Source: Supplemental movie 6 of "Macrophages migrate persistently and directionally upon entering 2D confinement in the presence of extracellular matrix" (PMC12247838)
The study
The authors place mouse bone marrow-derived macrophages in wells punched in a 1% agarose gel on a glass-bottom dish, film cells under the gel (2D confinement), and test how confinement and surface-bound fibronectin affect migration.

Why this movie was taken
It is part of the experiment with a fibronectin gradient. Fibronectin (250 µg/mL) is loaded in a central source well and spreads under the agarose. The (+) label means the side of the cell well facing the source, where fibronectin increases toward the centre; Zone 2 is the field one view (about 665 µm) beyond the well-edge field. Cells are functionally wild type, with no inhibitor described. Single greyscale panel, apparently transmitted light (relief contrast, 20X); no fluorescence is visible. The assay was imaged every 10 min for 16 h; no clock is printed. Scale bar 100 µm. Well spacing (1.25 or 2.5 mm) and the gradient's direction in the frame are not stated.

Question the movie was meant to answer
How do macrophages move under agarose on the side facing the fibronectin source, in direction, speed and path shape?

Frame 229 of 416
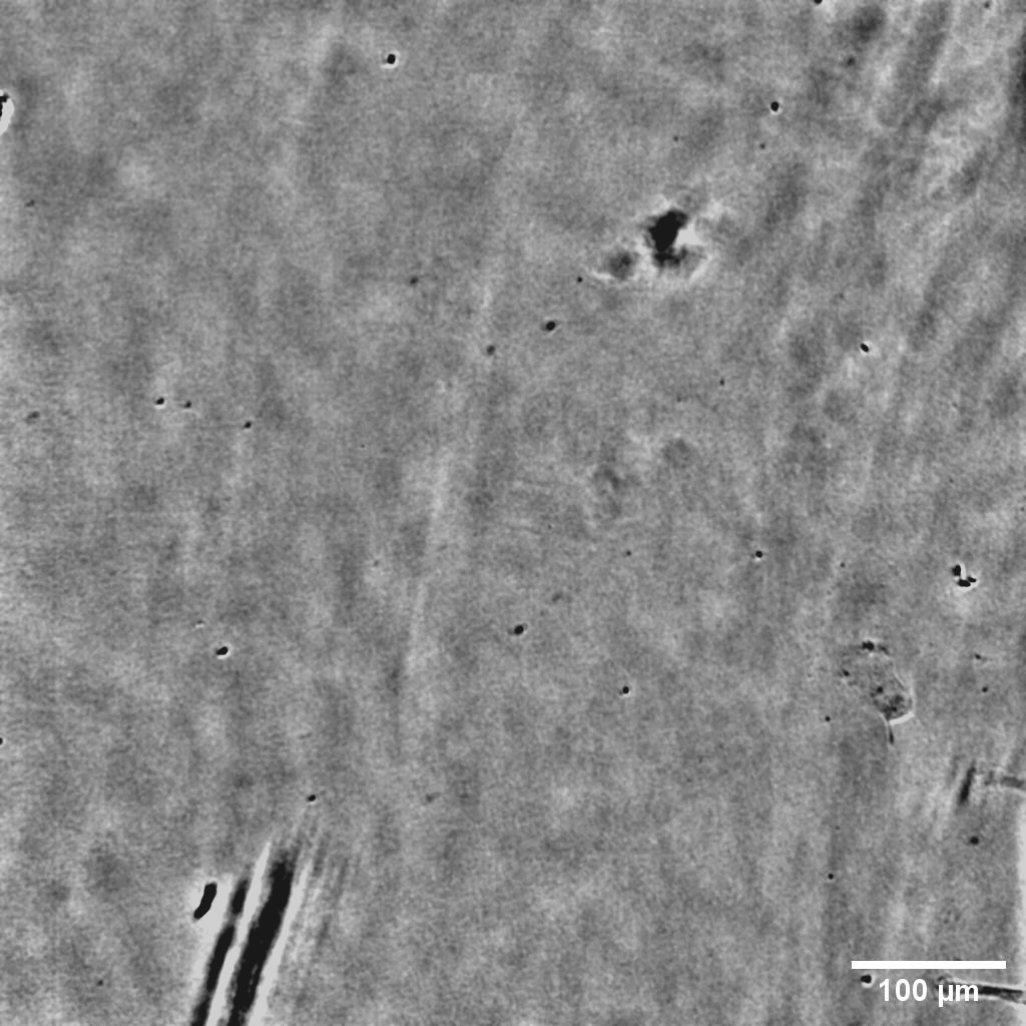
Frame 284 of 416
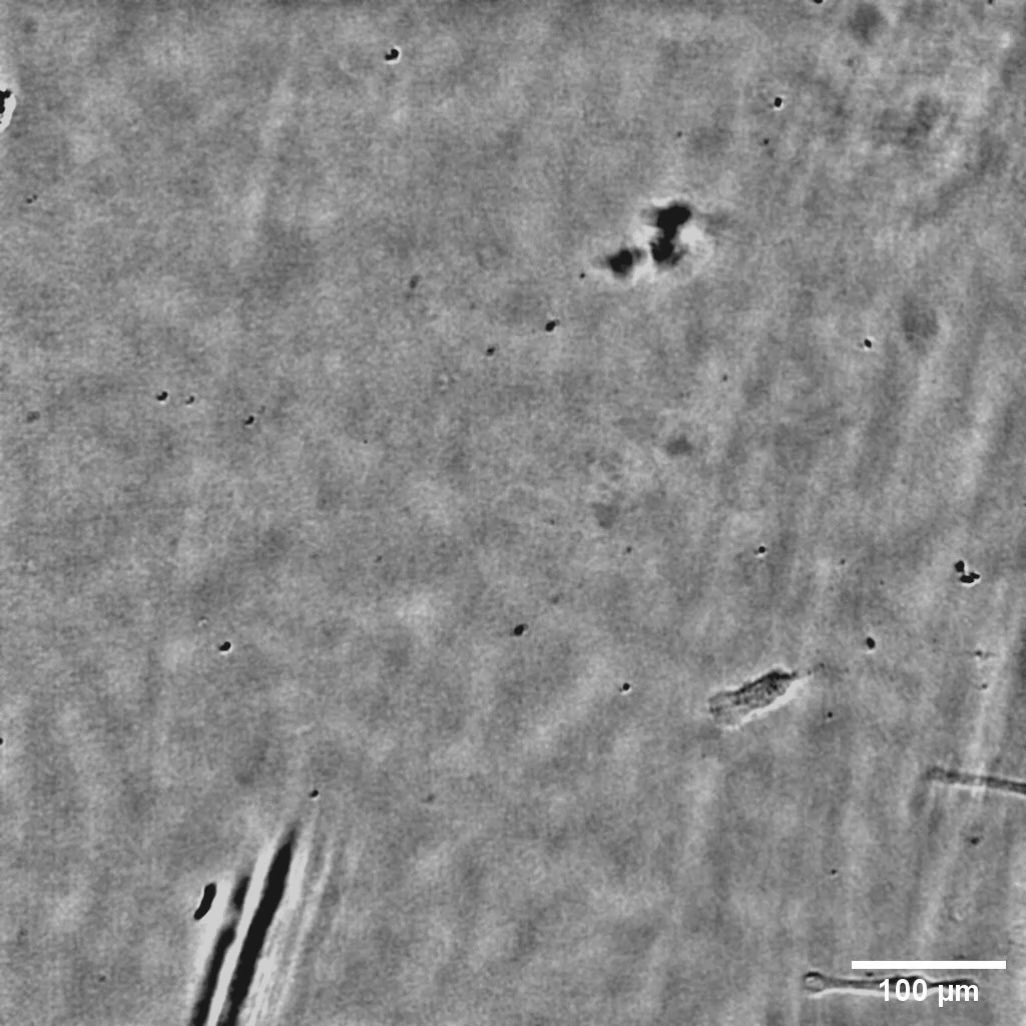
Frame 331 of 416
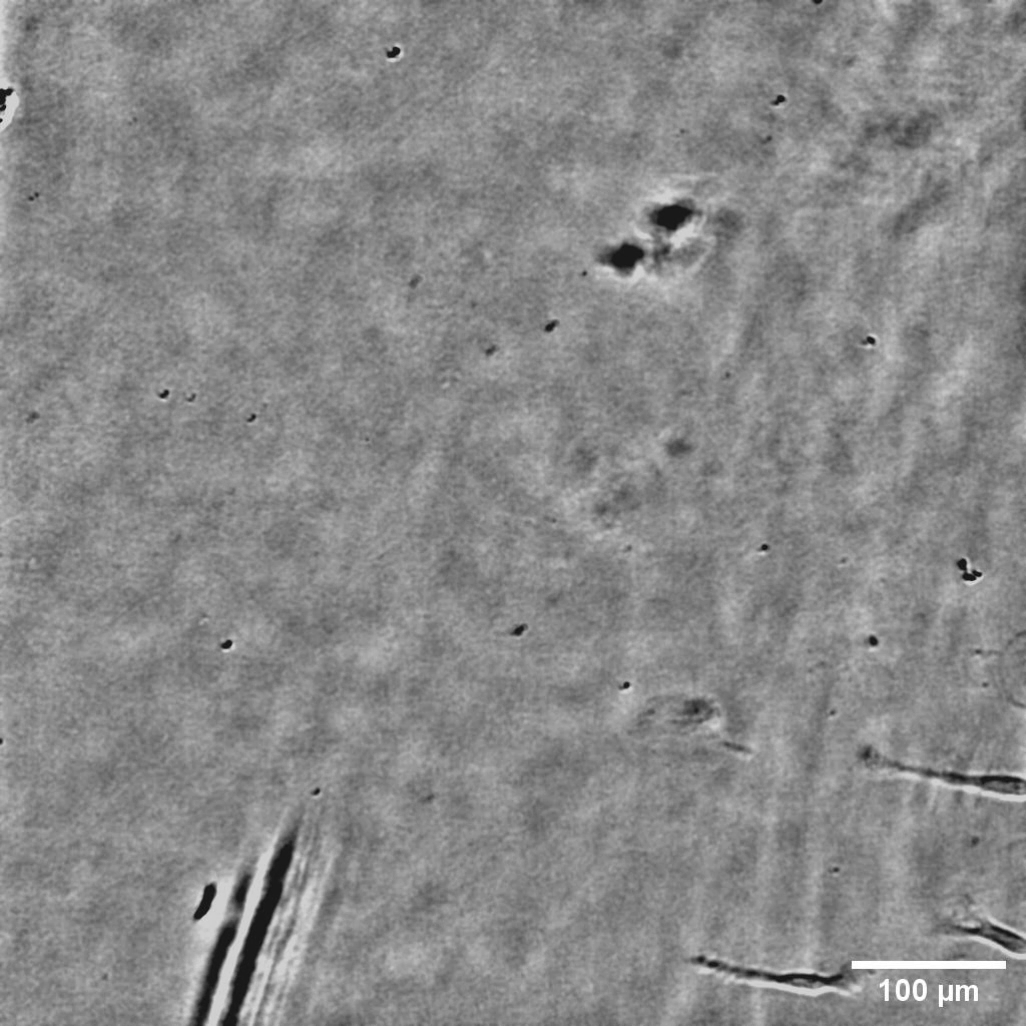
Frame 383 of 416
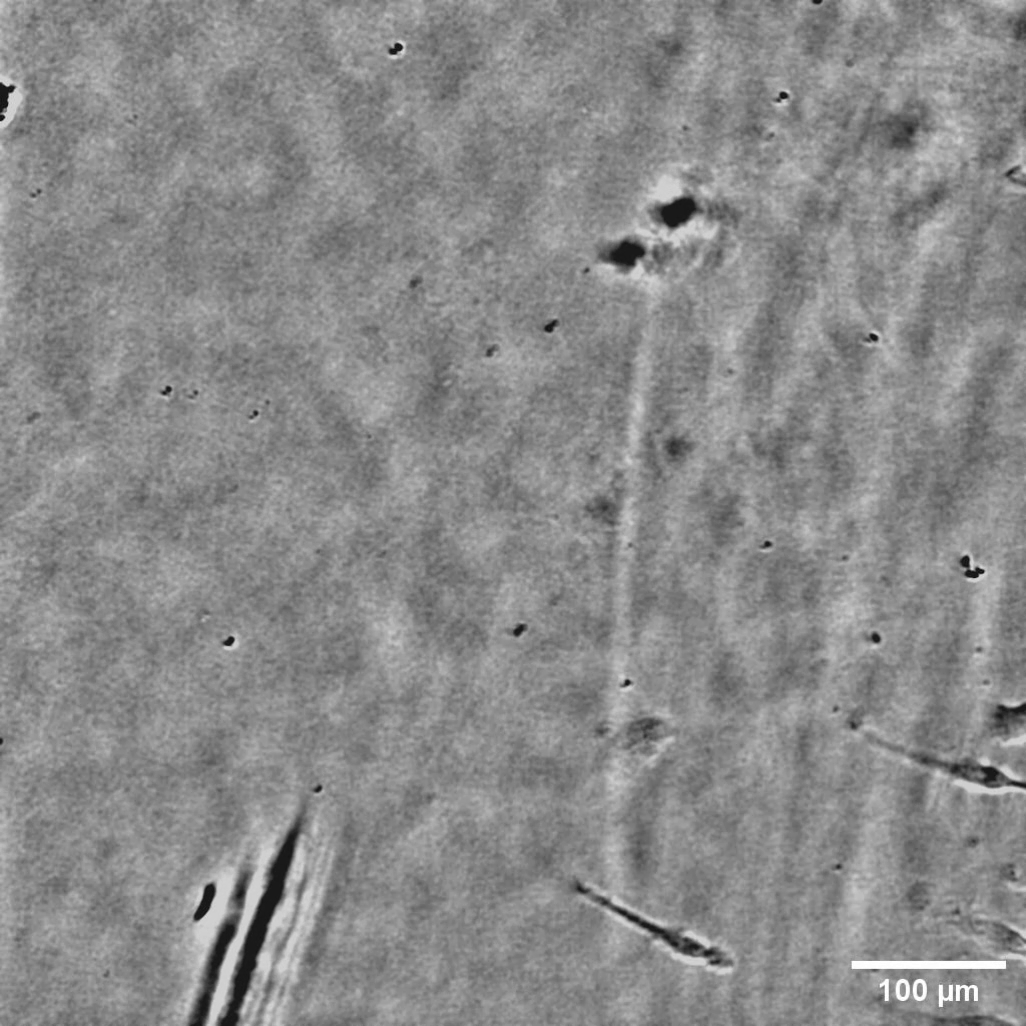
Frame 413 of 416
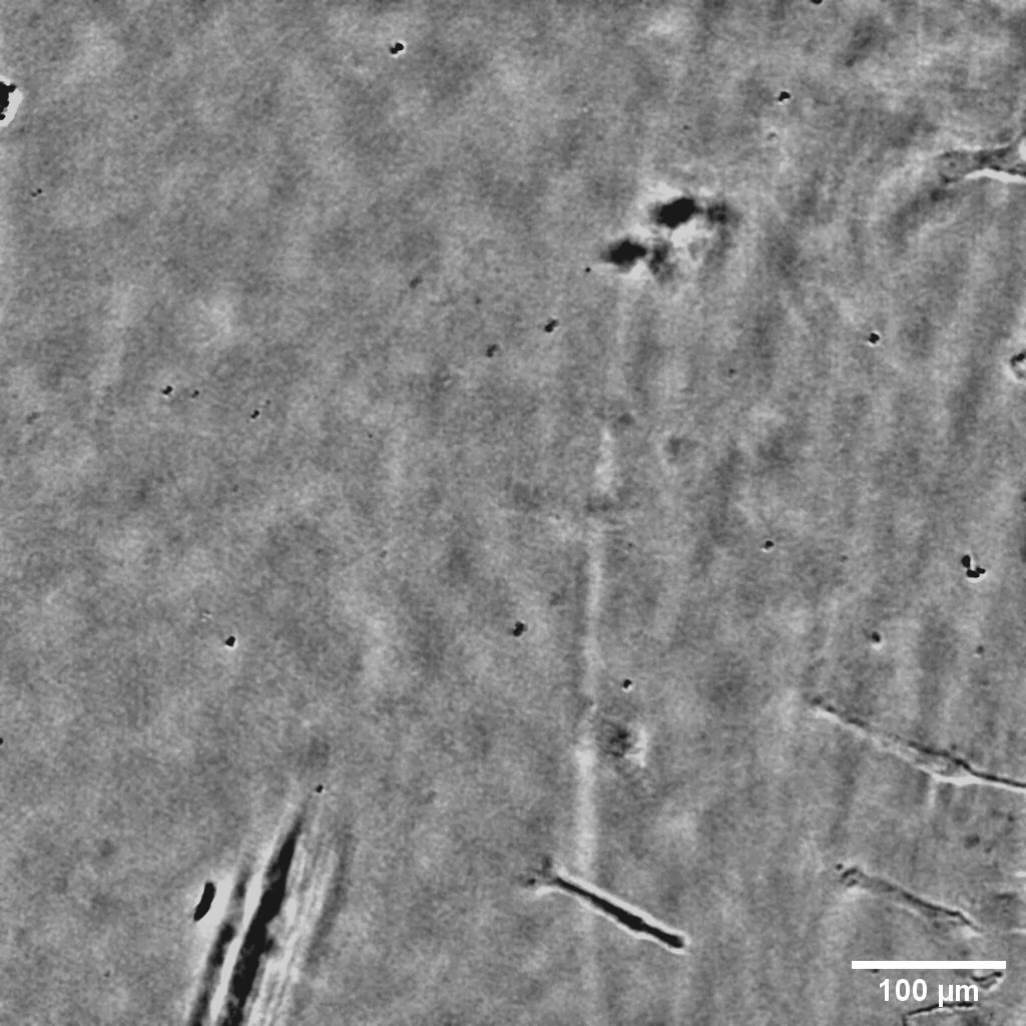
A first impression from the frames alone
A pale line links the blurred body to the two foremost cells, like a crease held up on tent poles. Frames: the line is first hinted at beside the blurred body at about frame 354 and is clear by 377. It runs alongside the compact macrophage and crosses near the tip of the slender cell. It then shifts inward at the end, by roughly 15 µm, as the cells advance. A straight line passing three raised or thick objects is what a soft sheet would form if they propped it up (inference). If so, the cells are shaping their own ceiling and may alter gap height for each other over hundreds of µm. At the end the line also appears to continue past the slender cell, so it may not be anchored there.

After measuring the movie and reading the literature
A pale gel fold meets two crawling macrophages
A long pale line late in the movie really does run from a blurred body past one macrophage to another, but similar bands are there before any cell arrives, so it is best read as a fold in a shifting gel that may have caught on the cells, which a shuffled-position test could not establish.

Macrophages under agarose are squeezed between glass and a soft sheet. Does a pale line late in this movie show two cells and a blurred body holding that sheet up like tent poles?

What spoke against this comes first. The claim needs band ends to lie at cells more often than chance. My first test detected nothing and is void. The second found 34 of 61 ends within 39 µm of a cell; when cell positions were shifted, 2 of 20 trials gave an equal or higher fraction. It also failed to recover the known line's full length. Pinning is therefore not established beyond the single line described here.

That line is real. It steps up at frame 366 to about 28 grey levels over a background SD near 3, and reaches about 380 µm. It runs from the blurred body past the compact macrophage, at first ending just below it. After the slender cell's tip crosses its path, it extends to that cell and stops there through u89-95. At frame 409 it jumps 15.6 µm in one image, while the cells barely move. Over the preceding images the line crept 6.5 µm while the cells moved 27-38 µm. The continuation past the slender cell is weak.

Cells are not needed for such bands. Eight stood above threshold in image 2, before any cell was in view, and a stronger one was present before the first cell entered.

The gel is a likely source. Two groups of specks, 17 and 6, slide about 24 µm relative to each other, and the larger group is strained by about 1.6%. Static specks are dirt in the optics. That the strained group is gel, and that its sliding produces folds, is inferred.

By eye, one earlier band joined the same two cells and shifted as they advanced; automatic search found several bands exchanging places instead.

Verdict: observation confirmed in one line of one field; tent-pole reading partly supported. A pre-existing gel fold caught on thick objects is about 0.45, chance crossing 0.3, active propping 0.17. Gap height and any effect on cells are untested. Creases at objects on soft surfaces are known. No such line was seen by eye in 0 of 5 other movies checked, and Figures 1-3 and S1-S5 do not show it.

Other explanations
1. Gel fold or refractive streak that meets the cells by chance, about 0.3. For: bands are common and near-parallel; fraction of ends near cells is within the shuffled range; no band follows a cell. Against: for this line the end sits at the slender cell through u89-95; the count near cells (34) exceeded 20 of 20 shifts, though that count favours the unshifted mask because more ends were found.
2. Cells actively prop up the gel and make the crease (first reader), about 0.17. For: ends at cells in 1 measured line and 1 episode by eye; the source paper likens its actin puncta to those of cells pushing upward. Against: bands of equal or greater contrast precede cells; line and cell motions differ. Not excluded.
3. Optical or processing artefact, about 0.05. Against: optical dirt is fixed while the line moves; group A speck depth is steady across steps (-80 to -83, u85-86; -86 to -79, u95-96). Not fully excluded: group B depth fell from -82 to -52 over the movie, and frame 409 has a larger whole-image change, 12.0 against about 7, so a small focus or lighting change may contribute to the jump.
4. A fibre or tether between cells, about 0.03. Against: broad, blurred, parallel to cell-free bands, jumps sideways as a whole.

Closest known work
PMC10126204 (opened in passages), nearest: a microparticle pushed sideways on a soft adhesive surface makes a crease that travels in a Schallamach-wave-like way. Same: crease of a soft surface localised at an object. Differs: one particle on an elastomer, no cells. Left as new: only a possible case with living cells as the objects, in 1 line.
PMC12247838 (source, opened): same assay, upward pushing cited; no crease.
PMC5549563 (abstract only): theory of frictional waves in a thin elastic plate on a rigid surface; no gel, no cells.
PMC12889812 (abstract only): neutrophils push outward on epithelium to widen a path; no gel fold.
Gaertner et al. 2022: cited by the source, not retrieved by search, not opened.

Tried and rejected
Static specks as glass: rejected, they are optical dirt. Sudden gel slip at the line's steps: A-B displacement has no step above 1.4 px; largest y step 1.05 px at u96, near noise. Slip pulse carried past group B specks: rejected, smooth tracks. Line locked to cell motion: rejected. Ends of bands at cells more than chance: run 1 void, no detections; run 2 inconclusive, 34 of 61 against null fractions 0.31-0.62, and failed its positive control. Cell-free band near x 440, u54-64: 13-16 grey levels over SD 4, weak. Compact-cell track of a check unreliable after u90, replaced by a check.

